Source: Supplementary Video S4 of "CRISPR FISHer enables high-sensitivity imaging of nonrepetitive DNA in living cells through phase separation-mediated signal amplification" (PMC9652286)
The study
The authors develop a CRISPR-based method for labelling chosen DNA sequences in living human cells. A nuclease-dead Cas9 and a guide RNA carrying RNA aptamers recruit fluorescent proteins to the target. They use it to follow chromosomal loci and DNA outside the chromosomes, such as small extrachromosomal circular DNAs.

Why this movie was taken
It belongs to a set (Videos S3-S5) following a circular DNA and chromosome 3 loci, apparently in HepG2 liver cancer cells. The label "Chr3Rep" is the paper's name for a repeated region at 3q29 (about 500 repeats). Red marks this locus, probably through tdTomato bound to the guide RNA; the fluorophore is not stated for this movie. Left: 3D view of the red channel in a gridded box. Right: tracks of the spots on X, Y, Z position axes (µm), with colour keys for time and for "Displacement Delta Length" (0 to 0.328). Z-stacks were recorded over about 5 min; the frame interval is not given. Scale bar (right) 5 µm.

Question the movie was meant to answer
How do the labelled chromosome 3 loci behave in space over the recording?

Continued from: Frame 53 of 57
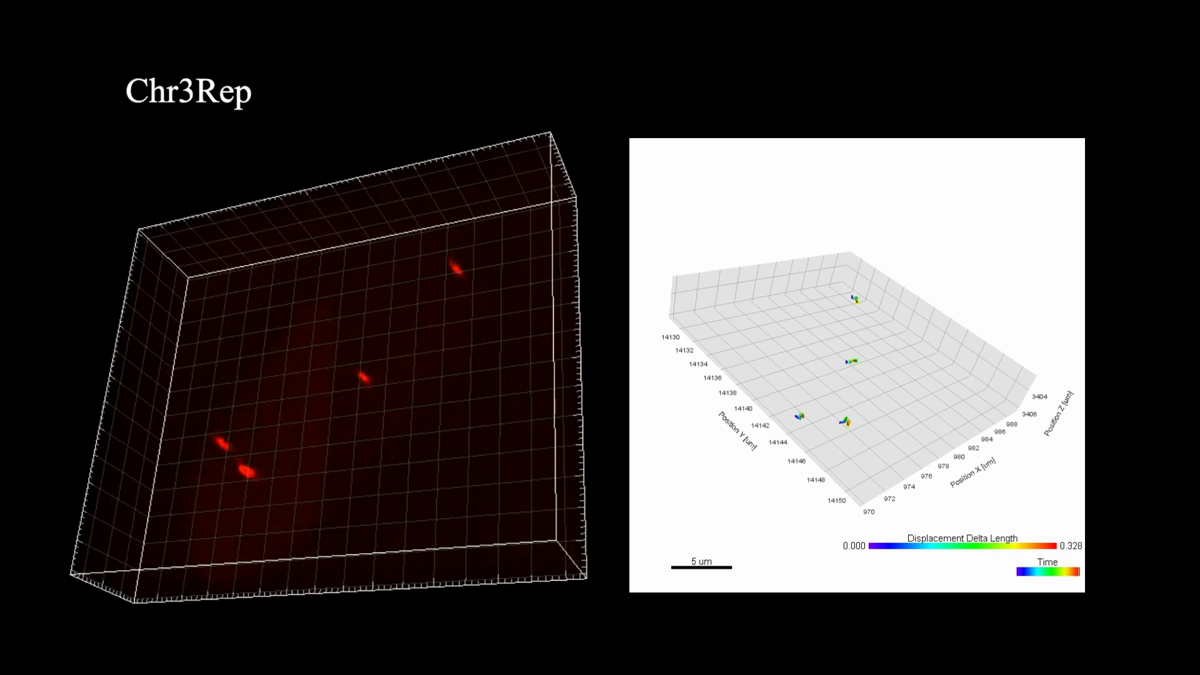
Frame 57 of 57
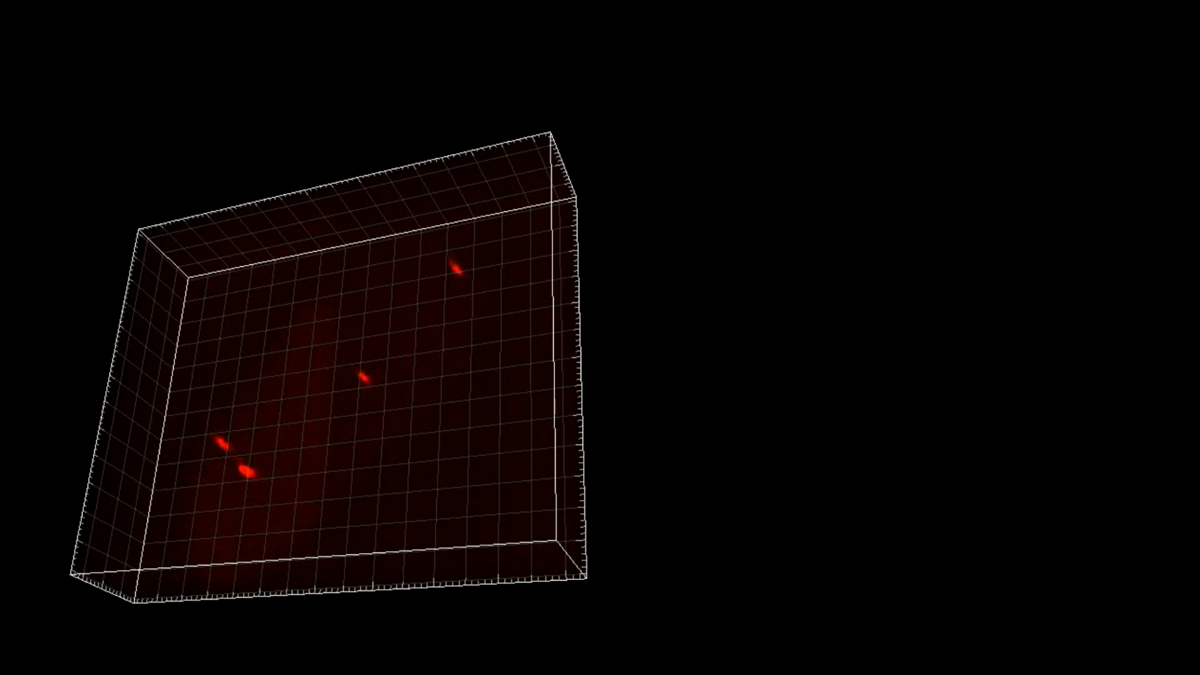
The Chr3Rep loci make no further recorded move: every focus matches its position and outline at frame 53, so the last z-stack is simply held while the plot and title disappear. The close pair's wider gap therefore has not been tested again, and the choice between jitter and slow drift of the larger locus stays open. The larger locus is still broader than its partner and unsplit, which leaves open whether it holds replicated sisters, a longer array or more bound complexes.

The remaining haze still separates into a brighter domain around the close pair and a dimmer one around the middle and distant foci. This fits two neighbouring nuclei with two chromosome 3 copies each, though there is no boundary marker.

Overall, each completed track spans roughly a micrometre or less. The smaller member of the pair ends close to where it began in this view. The larger member and the distant locus end farthest from their starts, having kept gaining distance. The first pattern is what confinement predicts; the second may include cell, nuclear or stage drift, or slow chromatin motion. The pair ends about a fifth farther apart than at the start, so shared translation alone cannot account for it.

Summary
A nuclease-dead Cas9 complex gathers fluorescent label at the 3q29 repeats, turning each Chr3Rep copy into a trackable focus. Thermal and ATP-driven forces shake the chromatin, while chromosome connectivity and crowding usually restrain it.

Times are estimates from the plot's time cursor, taking about 5 min in total; the motion updates roughly every 16 s and the frames between repeat a stack. Four loci persisted throughout, probably two in each of two neighbouring nuclei. Early on, the smaller member of the close pair made the largest single step of the recording, about 0.33 µm (frame 6), and later a step that mostly reversed (frames 15-18), while its larger partner hardly moved. From about 2.5 min (frame 30) the larger one began to step: first toward its partner, then back (frame 33), then away in several steps (frames 39-53). Meanwhile the foci lost about 40 to 50% of their displayed area and the diffuse haze dimmed, probably through bleaching. Frame 57 only repeats the last stack without the plot.

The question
The movie answers partly. All four loci stayed local: each track spans about a micrometre or less, no plotted step exceeds 0.33 µm, and many steps reverse (frames 18, 33 and 45). The opposing steps show that one shared translation cannot explain all the motion. The middle, distant and larger loci nevertheless end displaced the same general way, and the tracks agree, so cell, nuclear or stage drift probably contributes. The smaller member of the pair ends near its start in the 3D view.

The pattern fits confined chromatin, as measured for other dCas9-labelled loci in human cells, including MUC4 (PMC5424063), but does not prove confinement. In the projected view the smaller and middle loci stop spreading with time, while the larger and distant ones do not. Proof needs drift-corrected 3D mean-square displacement, a known frame interval and localisation error. The close pair never merged; its gap first fluctuated without trend and then widened to end about 20% wider than it began (frames 1, 31, 45 and 53).

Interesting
1. The larger member of the close pair changes behaviour. Its steps are among the smallest up to frame 27 and roughly three to four times larger afterwards, while its partner, probably in the same nucleus, shows no such rise. A local attachment, for instance to lamina or nucleolus, may have loosened, or chromatin activity nearby may have changed. Confidence in the change is moderate and in its cause low, with one locus and small steps; fading signal alone would be expected to affect the dimmer partner more. Tracking many pairs with lamina and nucleolar markers, and using pair distance to cancel shared translation, would test it.

2. This locus is also broader than its partner throughout (frames 1, 31, 45 and 57). It could hold replicated sisters, a longer array or more bound complexes. The size difference is clear; its cause is not. A replication marker, super-resolution imaging and array sizing would separate these.

3. Haze, probably unbound label, forms two adjoining domains: a brighter one around the close pair and a dimmer one around the middle and distant foci (frames 1, 31 and 57). This suggests two neighbouring nuclei with different amounts of label, each with two chromosome 3 copies, rather than one nucleus with four. Confidence is moderate. A nuclear envelope marker plus chromosome 3 painting would decide.

